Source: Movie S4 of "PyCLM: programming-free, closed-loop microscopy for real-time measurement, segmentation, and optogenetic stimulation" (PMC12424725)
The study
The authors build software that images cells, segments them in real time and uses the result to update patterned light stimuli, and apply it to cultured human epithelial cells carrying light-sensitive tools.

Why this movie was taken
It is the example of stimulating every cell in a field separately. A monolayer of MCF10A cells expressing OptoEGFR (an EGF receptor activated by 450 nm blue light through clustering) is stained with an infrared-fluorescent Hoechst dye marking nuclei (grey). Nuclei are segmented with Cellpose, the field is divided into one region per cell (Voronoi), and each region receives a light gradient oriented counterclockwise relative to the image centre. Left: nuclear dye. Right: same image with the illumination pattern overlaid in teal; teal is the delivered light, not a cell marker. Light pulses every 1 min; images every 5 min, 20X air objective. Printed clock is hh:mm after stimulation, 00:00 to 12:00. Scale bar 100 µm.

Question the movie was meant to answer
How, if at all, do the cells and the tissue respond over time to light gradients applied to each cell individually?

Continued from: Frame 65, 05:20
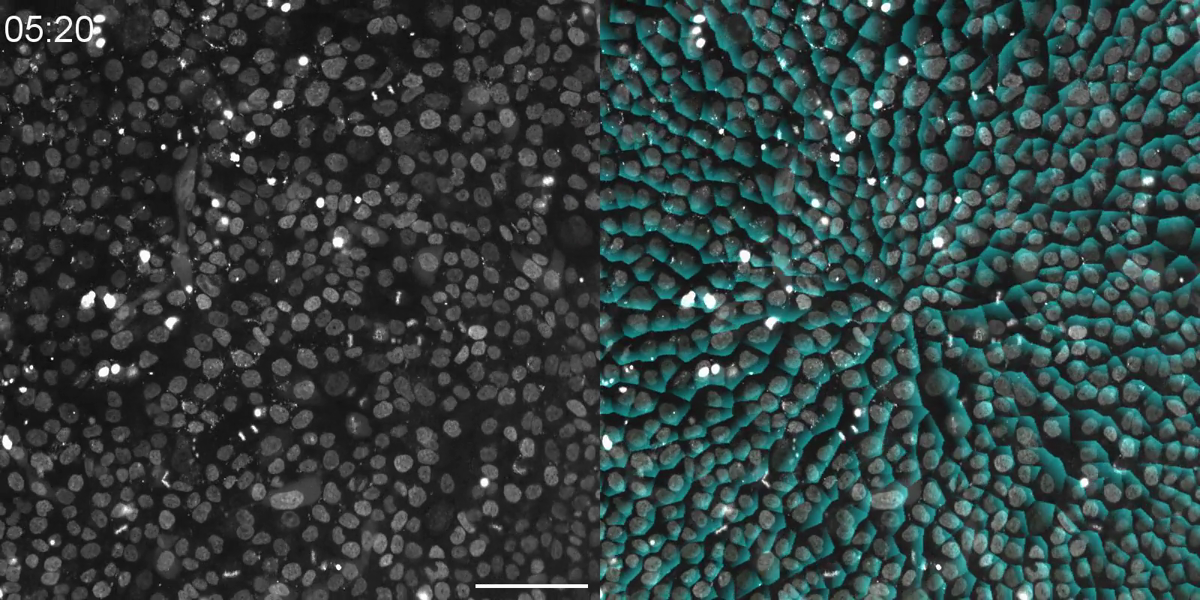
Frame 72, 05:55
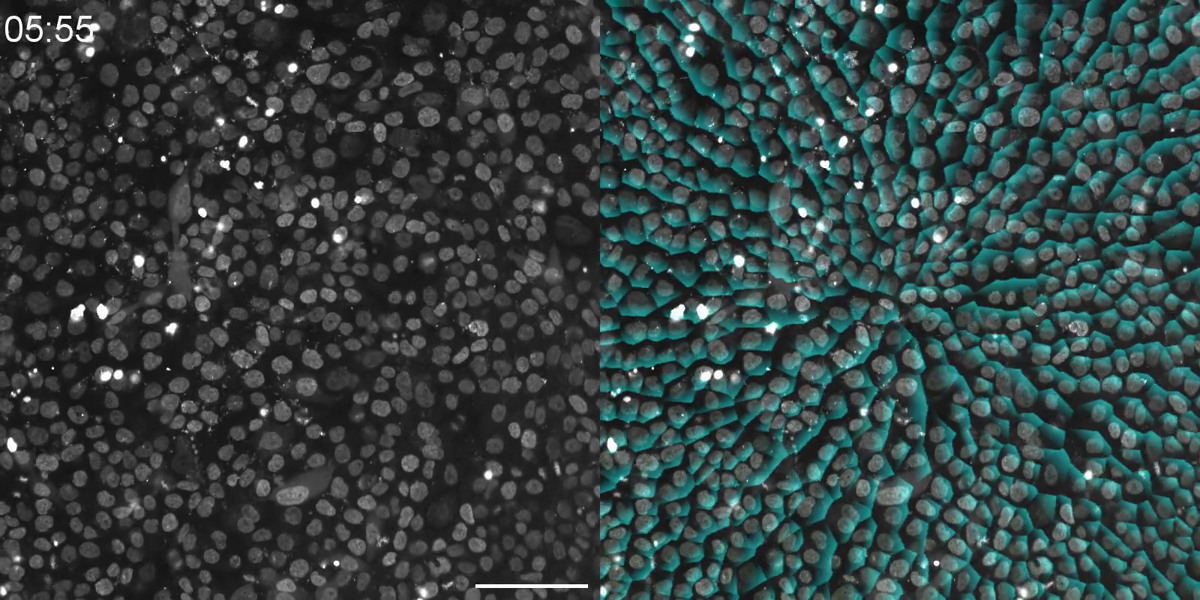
The sheet keeps turning counterclockwise, now with its upper and left sides leading. Bright bodies above and up-left of the centre shift left and slightly down by about 7-13 µm. Living nuclei above move left about 6 µm and those at left descend about 4-5 µm, with more than nine in ten following their cue, while those below and at right advance only about 3 µm. The very large nucleus goes right and up by about 5 µm each, and a body at lower right rises about 6 µm. Cells pulled toward their own lit sides, with junctions sharing the load, would give this curved pattern. The remains of the dead cell up-right of the centre hardly move, and living nuclei around them also drift slowly, as expected near a pivot.

Plates right of centre part between 05:20 and 05:30, and others above and below the centre part by 05:40. New entries replace them: above and left of the centre, one nucleus condenses at 05:45 and looks plate-like by 05:55, while another has ragged chromosomes. Division therefore continues at a steady, staggered rate. The bent plate at lower left has still not split at 05:55, about 50 minutes after it formed, so its spindle checkpoint probably remains unsatisfied.

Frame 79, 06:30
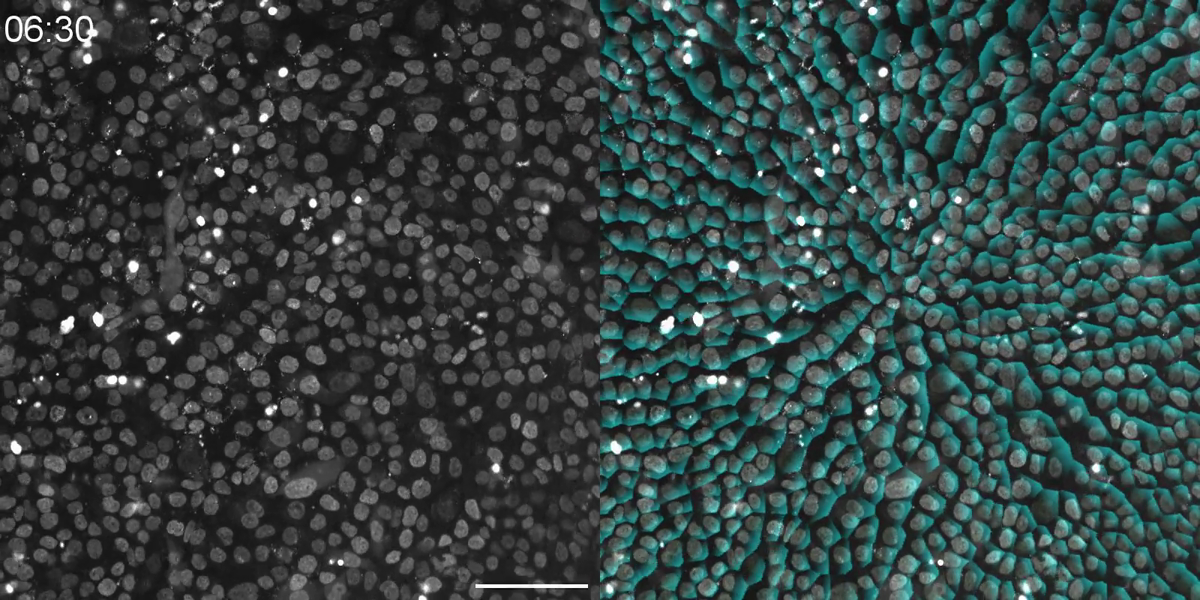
The sheet keeps turning counterclockwise and contracts inward as it does. Bright bodies above and up-left of the centre move left and down by about 6-9 µm, and those left of centre descend about 7-12 µm. Living nuclei agree: those above go left and those at left descend by about 5 µm, those below move right about 4 µm, and those at right rise only 1-2 µm. The very large nucleus moves right and up by about 6-7 µm each. The turning centre now sits about 65 µm right of the middle of the field. Nuclei also drift inward by about 3-4 µm per hour, perhaps because cells beyond the lit field are drawn into it. Light-biased crawling plus junctional pull still fits best.

Mitoses stay staggered. Far right of centre, ragged chromosomes at 06:00 form a plate by 06:05 and have parted by 06:20. Left of centre, a nucleus condensed by 06:05 has a plate by 06:20 and begins separating at 06:30. Just above the centre, chromosomes are condensed by 06:25 and compacting at 06:30. The bent lower-left plate blurs out of view by 06:20-06:30 without a visible split. Ordinary cycling explains these entries, though OptoEGFR could be sustaining it.

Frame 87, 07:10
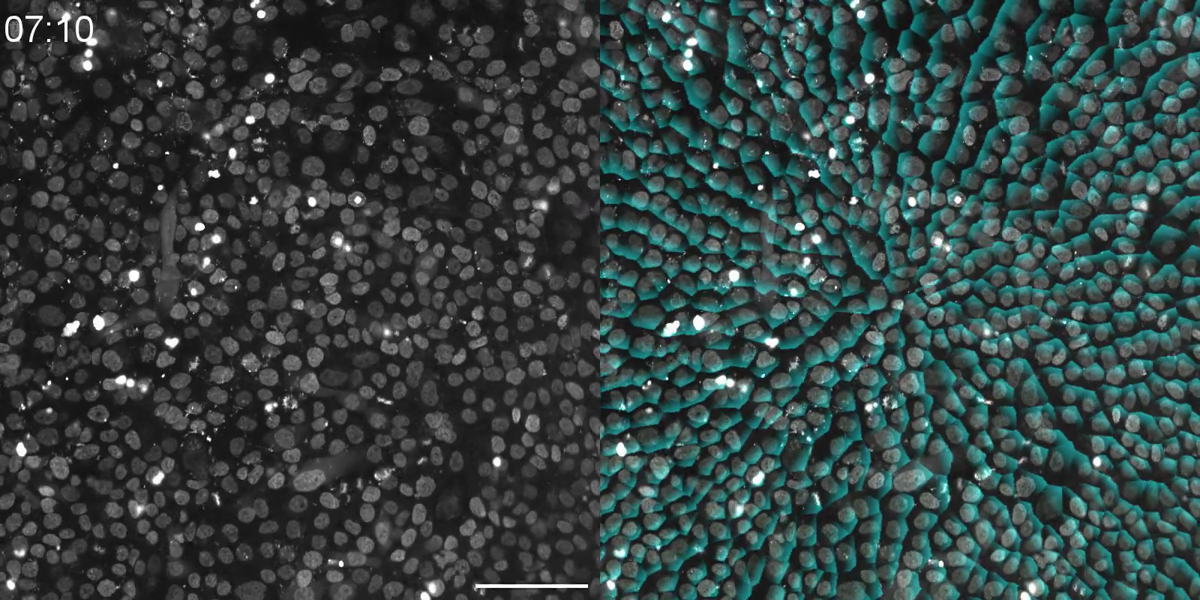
The sheet keeps turning slowly counterclockwise, about a point some 50 µm right of its centre, the pattern expected if each cell crawls toward its lit side and junctions share the pull. Bright bodies above the centre shift left and slightly down by about 12 µm. Living nuclei above go left about 6 µm and those at left descend about 5-6 µm, but those at right rise under 2 µm. The very large nucleus moves about 11 µm right and up, and a lower-right body rises about 5 µm. Nuclei at the centre itself are carried rightward, while those just up-right of it barely move, so the slow spot is off-centre and transmission remains patchy.

Mitoses continue alongside this motion. Just above the centre, the condensed chromosomes form a plate by 06:40, hold it at 06:50 and part at 06:55. In the lower left, another cell's chromosomes part by about 06:55. Two further cells, one above and one below-left of the centre, show ragged chromosomes by 07:10. By 06:40 a compact bright body lies beside the spot where the bent plate was lost; that cell may have died in mitosis, or older debris may have returned to focus. Mitotic cells probably round up and crawl poorly, which might locally weaken traction.

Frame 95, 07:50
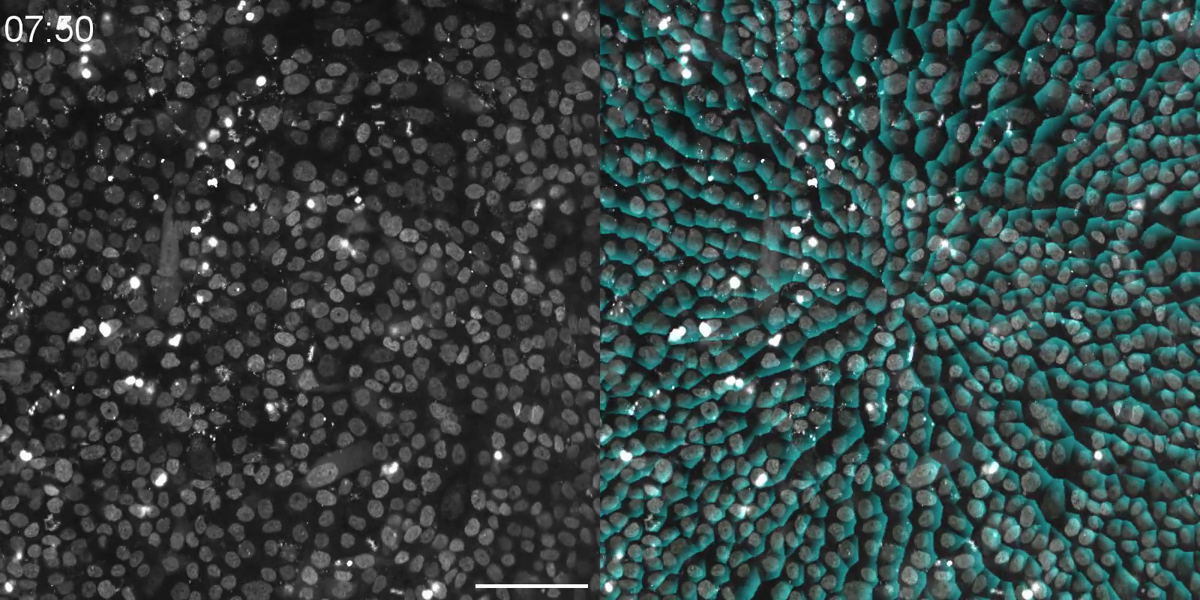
The sheet keeps turning about a slow spot to the right of its centre, but it shears as it moves, so cells probably crawl along their cues while junctions yield and rearrange rather than lock them into a rigid disc. Above and left of the centre, one bright body slides steadily left by about 17-19 µm, while another nearby moves only about 8 µm. Bodies farther left descend about 7 µm, the lower-left cluster and the very large nucleus move right about 10 µm, and the lower-right body rises about 5 µm. Living nuclei just up-right of the centre average only about 2 µm per hour, whereas those at the centre itself are still carried rightward.

Division remains brisk and staggered. The ragged chromosomes above the centre form a plate by 07:15 and part by 07:30; a plate below the centre separates at the same time. Another cell, up-right, condenses by 07:35 and holds a plate from 07:45. Just below the centre, ragged chromosomes at 07:45 align by 07:50. Prompt segregation suggests that hours of blue light have not broadly impaired spindles; whether OptoEGFR raises division rate stays untested.

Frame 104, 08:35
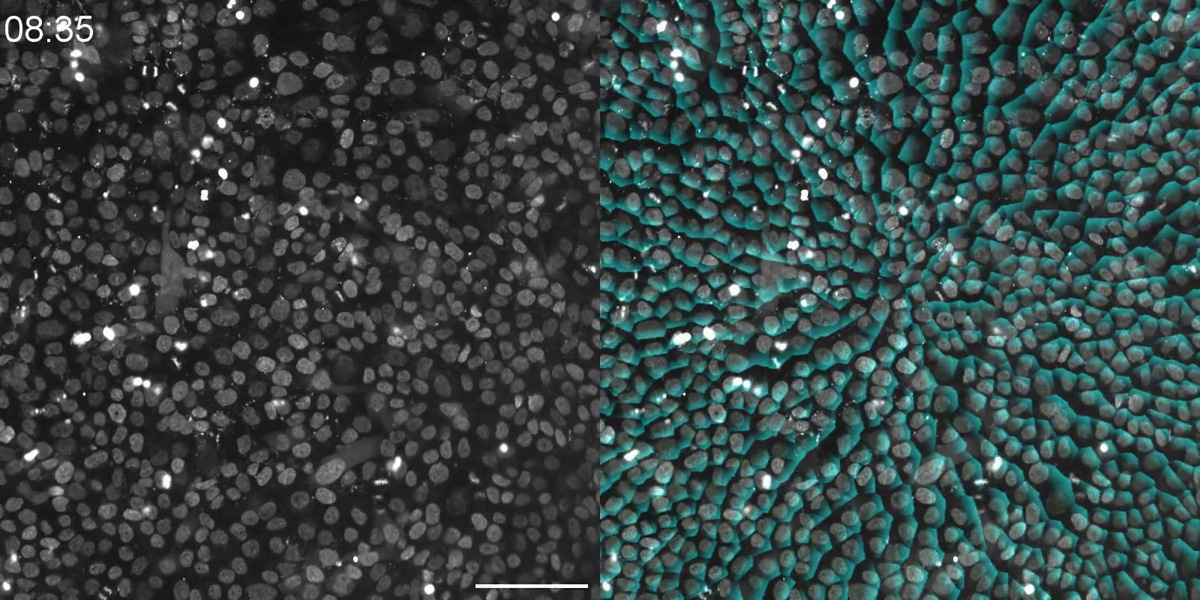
The sheet keeps turning counterclockwise at the slow, uneven pace of earlier hours, so cells probably still read their redrawn gradients rather than adapting to steady receptor activation. Bright bodies above and left of the centre move left and down by about 7-14 µm, lower-left ones slide right about 5-7 µm, and two at lower right move up and right about 7-8 µm. A body just up-right of the centre stays put. The diffusely stained cell at left, a narrow spindle at 07:50, shortens from above and spreads into a fan lower down. That could be a front broadening toward its cue while its tail retracts, but its true edge is uncertain.

Cells still divide out of step. The plate just below the centre parts by 08:05, and one in the upper left, aligned at 08:20, has split by 08:35. Right of the centre, ragged chromosomes at 08:20 align by 08:30, while above it another nucleus has condensed into a ragged cluster by 08:35. Continued division probably increases crowding, which may help limit the turning speed.

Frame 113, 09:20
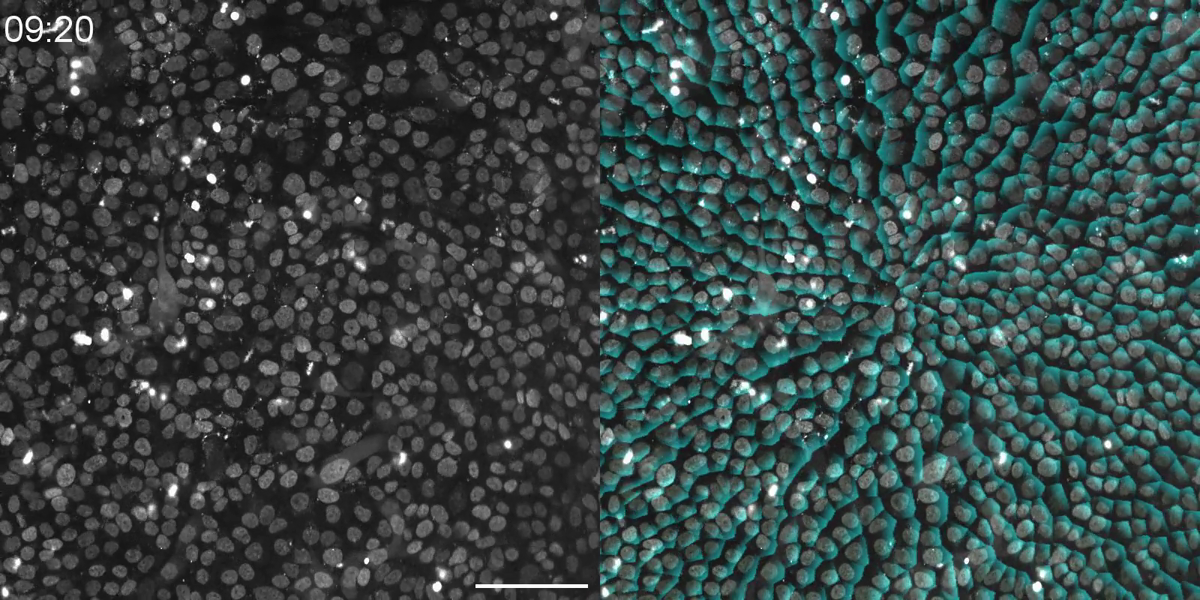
The sheet keeps turning counterclockwise around a quiet pivot, still with shear, so the tissue behaves more like a viscous layer of jointed crawlers than a rigid disc. Bright bodies up-left of the centre move left and down by about 5-13 µm, those below shift rightward by about 7-10 µm, and two at lower right move right and up by about 6-8 µm. A bright cluster at far left and a body at lower left barely move, so local coupling or debris adhesion varies. The diffusely stained cell at left advances its broad lower end about 20 µm downward and trails a long thin tail, supporting a spreading front with a lagging rear; it probably moves faster than its neighbours because it is less tightly held.

Divisions remain staggered. Left of and below the centre, chromosomes ragged at 08:50 align by 09:00 and appear to part by 09:10. Nearer the pivot, a coarsely granular nucleus at 09:10 holds a plate by 09:20. Such normal timing suggests little phototoxic stress on spindles.

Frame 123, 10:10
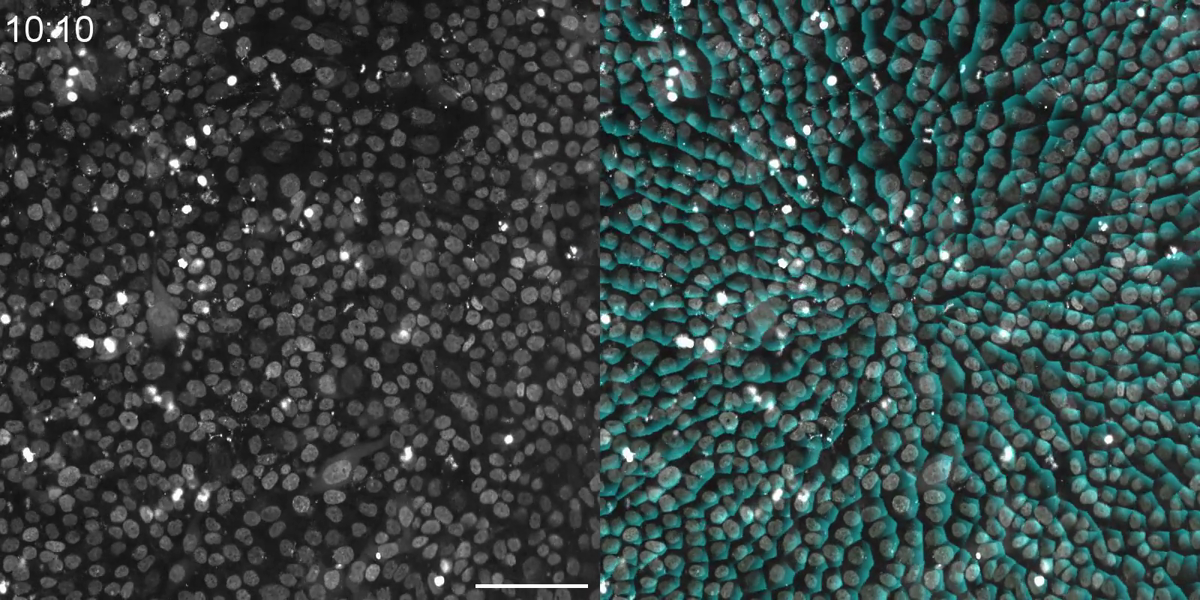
The sheet keeps turning counterclockwise, but its inner part is dropping out: within 100 µm of the centre nuclei turn at only about 3 µm per hour, against about 7 farther out. Bright bodies above and left of the centre move left and slightly down by about 8-13 µm. Living nuclei above go left about 7 µm and those at right rise about 6 µm, while those at left and below advance only about 3 µm and the very large nucleus about 2 µm. Probably each cell still crawls up its own gradient, but near the centre neighbouring cues point in different directions, so their pulls partly cancel as crowding raises junctional drag. The diffuse cell at left has drawn in most of its long upper tail while its body sits lower, which fits a rear detaching after the front has spread toward its cue.

Several cells divide above the centre. One has ragged chromosomes at 09:55, a plate at 10:00 and two parted sets by 10:10; a neighbour's plate also splits by then, and a third cell goes from a rounded nucleus at 09:55 to a chromosome ring at 10:00. Below the centre, an earlier plate has parted by 09:35. Their stages differ, so this local cluster may be chance; OptoEGFR could contribute, but the movie cannot show it.

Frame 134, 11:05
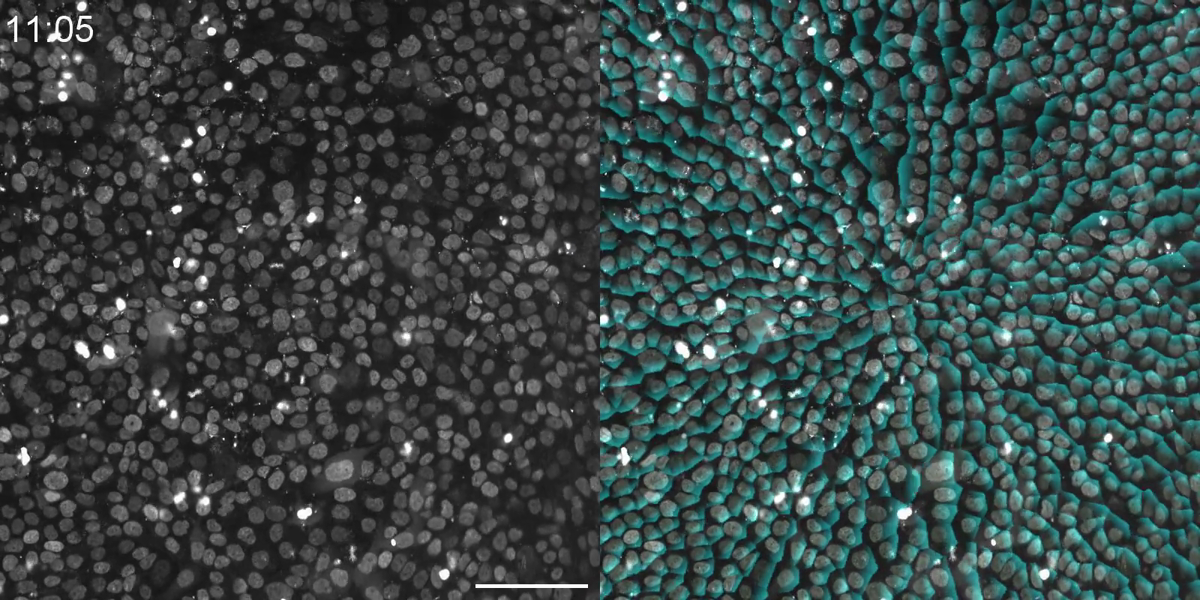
The counterclockwise turn slows to about 4-5 µm per hour and the centre stops. Within 100 µm of the centre, net turning falls below 1 µm per hour, while farther out nuclei still move at about 5. Nuclei above the centre go left about 6 µm and those at right rise about 4 µm, but those at left and below advance only about 3 µm, the very large nucleus less. Light-biased crawling still fits; crowding could be slowing it, and weaker receptor signalling after hours of light would look similar. The diffuse cell has retracted its tail and barely advances.

One cell appears to die by apoptosis. Left of and below the very large nucleus, a speckled nucleus breaks into rounded bright globules by 10:20-10:30, which draw together into a compact mass by 10:55. It never forms a plate, unlike the mitoses, so caspase-driven chromatin collapse is likely. A single death could reflect crowding, dye or light stress, or normal turnover.

Below and left of the pivot, ragged chromosomes at 10:20 form a plate by 10:25-10:30. The plate turns nearly a right angle by 10:40 and parts by 10:45, probably because cortical motors rotated the spindle. A neighbour's plate splits by 10:55, and a new one forms near the pivot.

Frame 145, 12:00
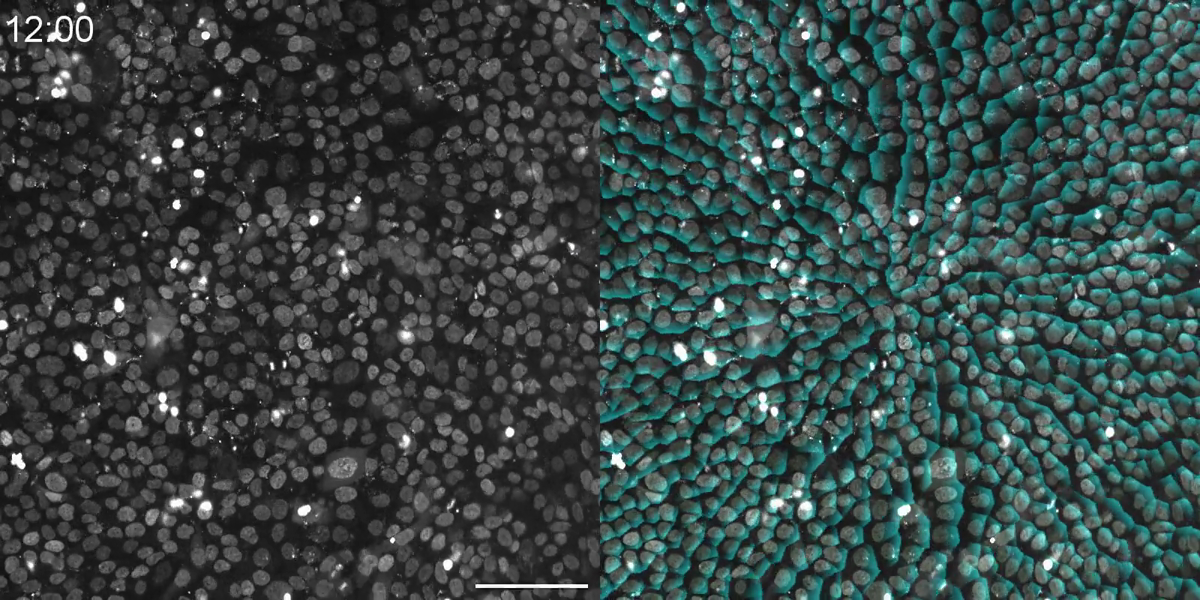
The sheet ends its 12 hours still turning counterclockwise, but at only 3-4 µm per hour, about half its earlier pace. Four in five living nuclei outside the centre still move with their cue, so direction outlasts speed. Nuclei above the centre go left about 5 µm, those at right rise 2-3 µm, and those at left and below advance 1-2 µm; the inner 100 µm hardly turns. Bright bodies above and left move left by up to about 10 µm and several at lower right rise about 5-9 µm. Crowding probably raises junctional drag, since about half again as many nuclei fill the field as at the start, though weaker receptor signalling after prolonged light would look similar.

Cells keep cycling: below and left of the pivot, one nucleus becomes granular by 11:25, a ragged chromosome cluster by 11:30 and a plate by 11:40, and its chromosomes have parted by 12:00. A neighbour and the very large nucleus look coarsely granular at 12:00, perhaps entering prophase.

Across the movie, private gradients coincide with slow, shearing rotation of about 6-8 µm per hour for most of its length, best explained by each cell crawling toward its lit side. Without an unlit or clockwise control, causation remains inferred.

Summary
MCF10A cells form a junction-coupled sheet in which blue light clusters OptoEGFR, probably biasing Rac-driven protrusion toward each cell's brighter side. Neither receptor activity nor protrusions are visible here. Living nuclei begin turning counterclockwise within the first hour, from about 2 µm per hour to 5-6, and hold about 6-8 µm per hour from 01:30 to about 10:00, with 80-90% of nuclei following their cue. Cells above the centre joined fully only after 03:45. Bright dead bodies lag or stay stuck, so they under-report the motion. Neighbours moved unequally: nuclei 50 and 250 µm from the centre differed far less in speed than a rigid disc would require, so the sheet sheared. Turning halved by 12:00.

Cells divided out of step throughout, often aligning chromosomes within 20-30 minutes and separating them within 5-10. By 12:00 about half again as many nuclei filled the field, through division and some inward drift. Two nuclei apparently fragmented by apoptosis (03:55-04:30 and 10:10-10:55); the remains of the first are the immobile body up-right of the centre, and living nuclei around it were slow too.

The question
The movie answers this partly. Individually delivered gradients were accompanied by a steady counterclockwise flow that rose gradually after the light began: left above, down at left, right below and up at right. Debris fixed in the upper left while cells stream past it excludes stage drift. In the paper's companion movie of one lit disc (Movie S1), the same cells moved inward at about 5-10 µm per hour around its edge and showed no consistent turning in the first eight hours, which supports steering by the light pattern. It is not a matched control. With no unlit, reversed-gradient or receptor-free control here, causation stays inferred. Nor can the movie separate cell-autonomous steering from neighbours' pull: in another migrating epithelium, EGFR activity was uniform within cells while Ras was biased to the front (PMC12377714), so a one-sided receptor signal should not be assumed. Effects on division remain unresolved.

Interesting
1. Flow dies from the centre outward. At 10:00-12:00 nuclei within 100 µm turn below 1 µm per hour while those beyond 150 µm keep 5-6. Cells are only slightly denser at the centre, so crowding alone does not explain the pattern; there, neighbouring cues point different ways and may cancel. Cells also slow by 10-12 hours in Movie S1, so part of the slowing is not specific to rotation. I am sure of the slowing, unsure of its cause. Block division, vary density and image an ERK reporter.

2. A diffusely stained cell left of the centre spreads a broad lower end and retracts a long tail (07:50-10:10), then its advance slows. It may be a weakly jointed cell responding more freely to light. The shape change is clear, but its cause is a guess. Label membrane and E-cadherin, and reverse its gradient alone.

3. Some cells divide abnormally. One upper-left cell splits its chromosomes three ways at 03:35-03:40 and leaves three small nuclei; a second three-armed plate breaks into several masses by 04:00; a lobed nucleus holds a bent plate for about an hour from 05:05. The three-way split is clear; its cause is not. Extra centrosomes from earlier failed divisions are likely, since tetraploid cells can divide this way (PMC3208627), and the very large nucleus hints at polyploidy. Label centrosomes and tubulin, measure DNA content, and compare unlit and unstained cultures.

